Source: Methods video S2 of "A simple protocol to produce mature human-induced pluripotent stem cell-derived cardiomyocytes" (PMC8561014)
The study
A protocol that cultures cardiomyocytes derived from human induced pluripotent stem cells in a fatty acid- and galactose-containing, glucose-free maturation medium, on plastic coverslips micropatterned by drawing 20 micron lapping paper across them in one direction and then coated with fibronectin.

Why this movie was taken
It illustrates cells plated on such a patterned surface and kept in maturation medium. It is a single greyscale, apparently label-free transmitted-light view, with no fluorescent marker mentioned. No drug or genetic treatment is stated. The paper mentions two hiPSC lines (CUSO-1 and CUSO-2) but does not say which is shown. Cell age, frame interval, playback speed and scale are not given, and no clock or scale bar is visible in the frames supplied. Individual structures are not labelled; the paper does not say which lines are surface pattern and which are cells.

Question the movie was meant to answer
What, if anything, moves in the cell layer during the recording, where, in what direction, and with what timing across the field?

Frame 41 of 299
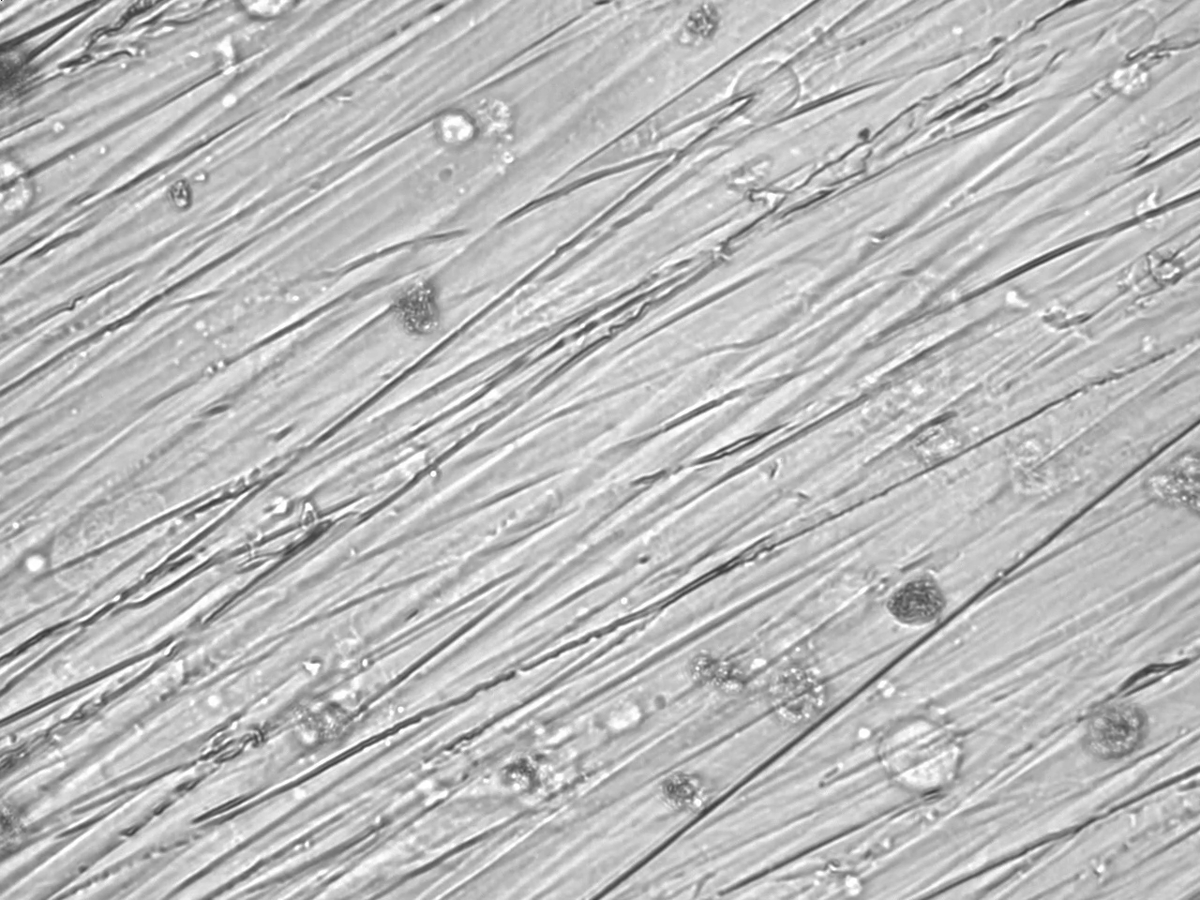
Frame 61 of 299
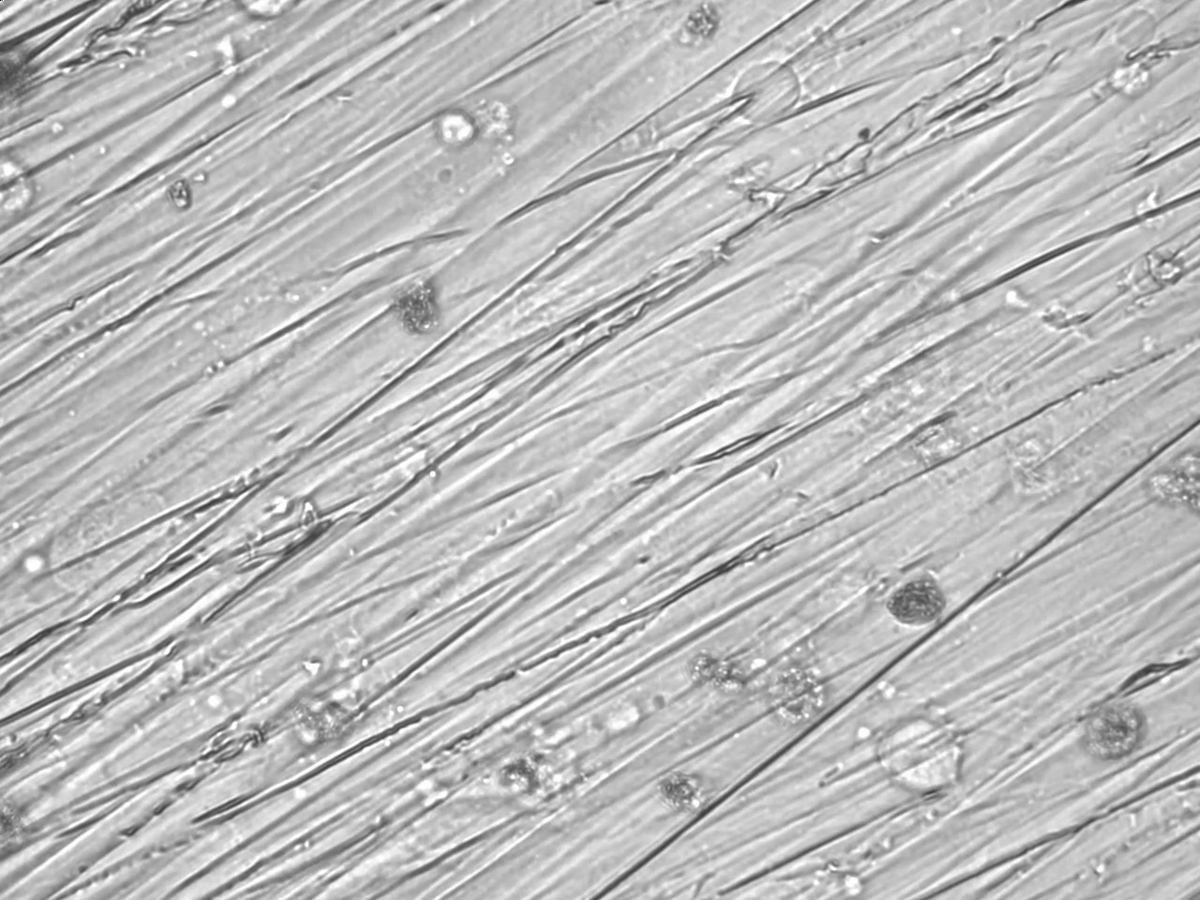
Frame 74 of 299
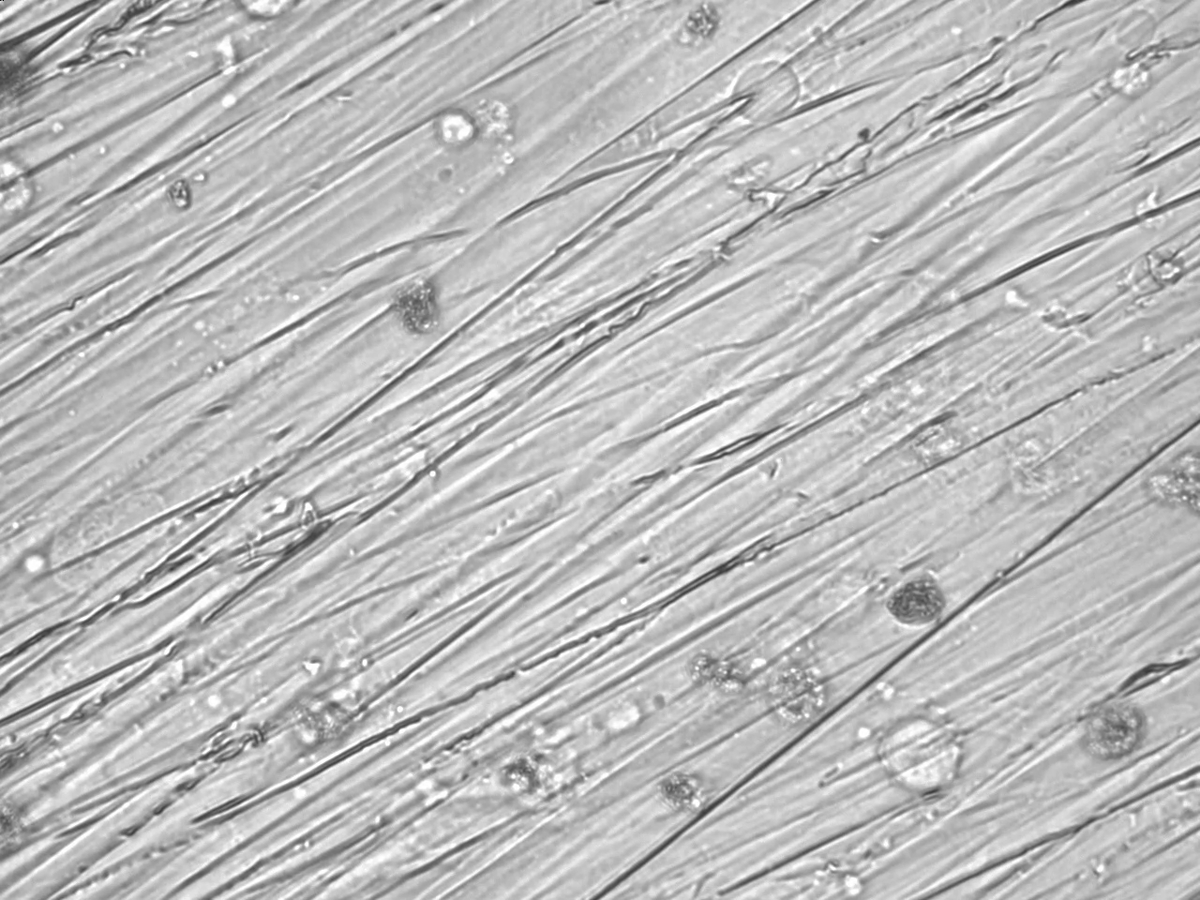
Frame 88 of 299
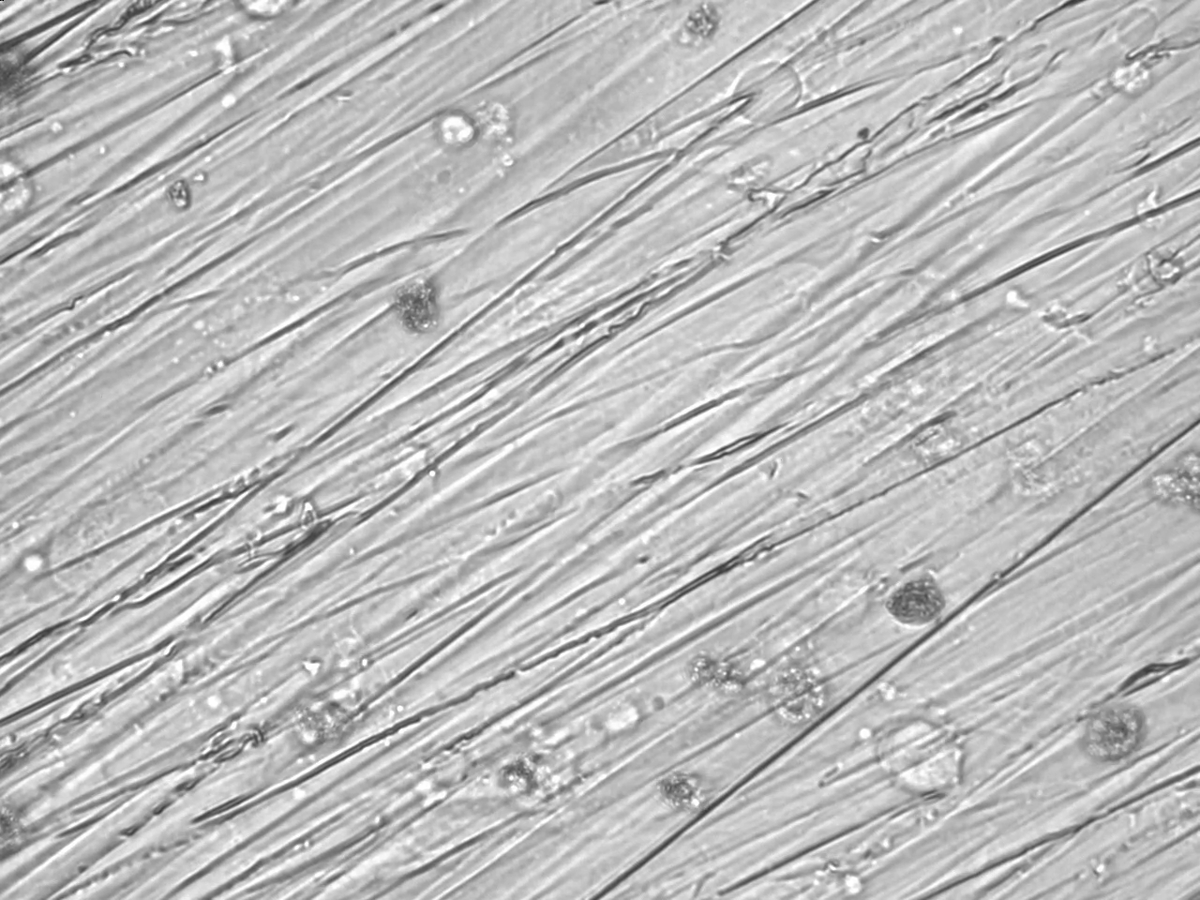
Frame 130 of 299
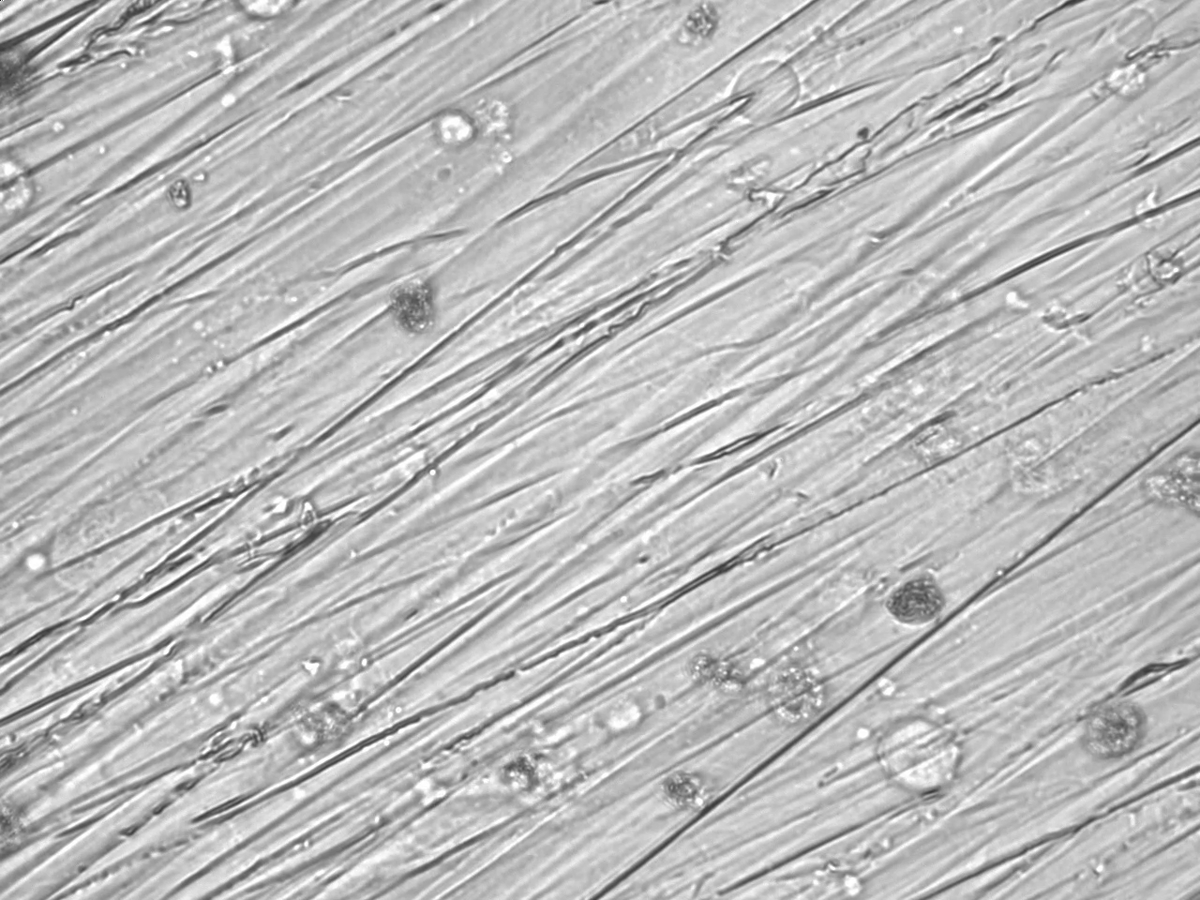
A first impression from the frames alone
The pale cell gives one own-timed twitch in every layer interval, as if each layer beat resets its clock. The six layer intervals contain pale-cell twitches at about 71, 112, 164, 189, 242 and 279: one per interval, 30, 37, 35, 24, 33 and 31 frames after the preceding layer onset. The one at 164 begins one frame before the layer, so it may be the cell's own twitch coinciding with a beat. An independent oscillator need not keep this one-to-one relation. The two layer beats that came 4 and 6 frames after its twitch, without clear rounding, sit inside its long twitch-to-twitch gaps (71 to 112 and 242 to 279, or 41 and 37 frames). Gaps that start from a shared activation are 31 (40 to 71), 25 (164 to 189) and 33 (209 to 242). This hints that the layer delays the cell even when it does not visibly fire it. Weak electrical current or the stretch the layer applies could do this (modulated parasystole). The similar periods of cell and layer could also produce it by chance in so few cycles.

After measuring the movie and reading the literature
One cell twitches alone between sheet beats
In one film of a beating sheet of human stem-cell heart muscle, a single pale cell also twitches by itself between sheet beats; two sheet beats seem to make it twitch and restart its timing, but a strict one-twitch-per-beat rule and a delaying effect of other beats are not established.

Some needed tests cannot be run: the film has no voltage, no calcium, no drug and no replicate. What follows is about one cell and seven layer beats.

The sheet beats at frames 41, 75, 129, 165, 209, 248 and 288, starting within a frame at six places. Near the lower edge a pale rounded cell also shortens by itself. Both its edges close in by 3-5 pixels at 71, 112, 189, 242 and 279 while nearly all the rest stays still. A sixth solo twitch, at frame 12, was missed by the first reader; it precedes the stage jolt.

Is there exactly one own twitch per layer interval? Six of six complete intervals fit if the twitch at 164, about one frame before a layer beat, is the cell's own; five of six if the layer drove it. A smaller shortening at 40 also leads its beat. If that too is own-timed, the incomplete interval ending at 41 holds two. But the event at 40 is weak, so the rule is insecure, not disproved.

Does the layer reset the cell? Two beats, 129 and 209, come with shortening in the same frame that matches the solo pattern (0.42 and 0.57 of a solo twitch, against -0.08 and -0.03 at the beats of 75 and 248, which follow a twitch by 4 and 6 frames; 0.15 at 288, 9 frames after). If both 129 and 209 restart the clock, two outlying gaps of 52 and 53 frames become ordinary delays of 35 and 33, and the variation falls from 0.29 to 0.165; no other one or two beats do this. This favours capture with a refractory period. Against it, the fits are modest, the ordering of two captures and three failures has p = 0.10, and at 41 and 165 the cell leads, so they are not clean captures. Simulated capture and reset gives perfect alternation in 9-37% of runs and a layer-blind cell in 0.3-10%.

Do beats that fail to fire the cell delay it? Only two gaps, 41 and 37 frames, bear on this (p = 0.10 or 0.048, chosen afterwards). Letting these beats reset too lowers the variation slightly further, to 0.13. It remains possible. Stretch and current cannot be told apart.

The source paper presents synchronous contraction and shows no beat timing in any figure. The nearest opened paper, PMC12900431, measured capture and delay in hiPSC-cardiomyocyte spheroids. What is left is a single-cell example of a known kind.

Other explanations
1. Modulation: non-capturing beats (75, 248; n = 2) delay the cell. For: gaps of 41 and 37 are the longest of five (p = 0.10) or seven (p = 0.048, post hoc); letting all four beats reset gives the lowest delay CV bar none tested (0.130, against 0.165 for the two captured beats). Against: n = 2, small gain for added freedom, and 28-frame variation exists without them. Not excluded; about 15%.

2. Independent oscillator. For: one-per-interval in up to 10% of simulations. Against: four near-coincidences in seven beats has p about 0.002 by a simple 3-frame window, but counting only the two clean ones p = 0.13, and the 52/53-frame gaps. About 10%.

3. Passive layer pull explains 129 and 209. For: fits are imperfect. Against: solo coefficients of 0.42 and 0.57 versus -0.08 and -0.03 at 75 and 248. About 12% (overlaps rival 2).

4. The cell triggers the layer at 41 and 165. For: it leads by about 1 frame. Against: six clear solo twitches are followed by no immediate beat, and six places start together. About 4%.

5. Jolt or codec artefact. Against: confined to one cell, repeated, before the jolt. Under 2%.

Stretch versus electrical current cannot be separated.

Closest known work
Nearest: PMC12900431 (opened, passages): phase response curves of hiPSC-CM spheroids and modulated parasystole; early stimuli have negligible effect or lengthen the cycle, late ones trigger or shorten. Same principle. Differs: imposed optogenetic stimuli, spheroids, voltage, long records. Left as new: only an apparent single-cell example inside a patterned sheet, seen by movement.

PMC517946 (opened, passages): two independently beating rat myocytes synchronise after contact; no capture or refractory analysis in a sheet.

PMC5797104 (opened, passages): theory of mechanically driven cardiomyocytes with spontaneous, entrained and alternating regimes; mechanical pacing takes many minutes, so fast reset by stretch has no direct support there.

Not opened, abstracts only: PMC8178324 (interval synchronisation in clusters), PMC13271624 (weak hiPSC-CM coupling).

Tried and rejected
My first version said the one-per-interval rule fails outright and that four layer beats capture the cell; both were too strong. The failure depends on classing the weak event at 40 with that at 164, or both as layer-driven; captures are clean at two beats only. Patch differences could not separate shortening from pull; edge tracking and template regression were used. Jolt origin of the frame-12 twitch rejected. Dragging by a neighbour not supported by the solo motion map, though a weaker nearby area also moves. Block onset at 248 was contaminated by a frame-251 image change, probably a codec keyframe, and was replaced by patch trackers. Seven literature searches found no report of this cell-in-sheet case in the open subset.

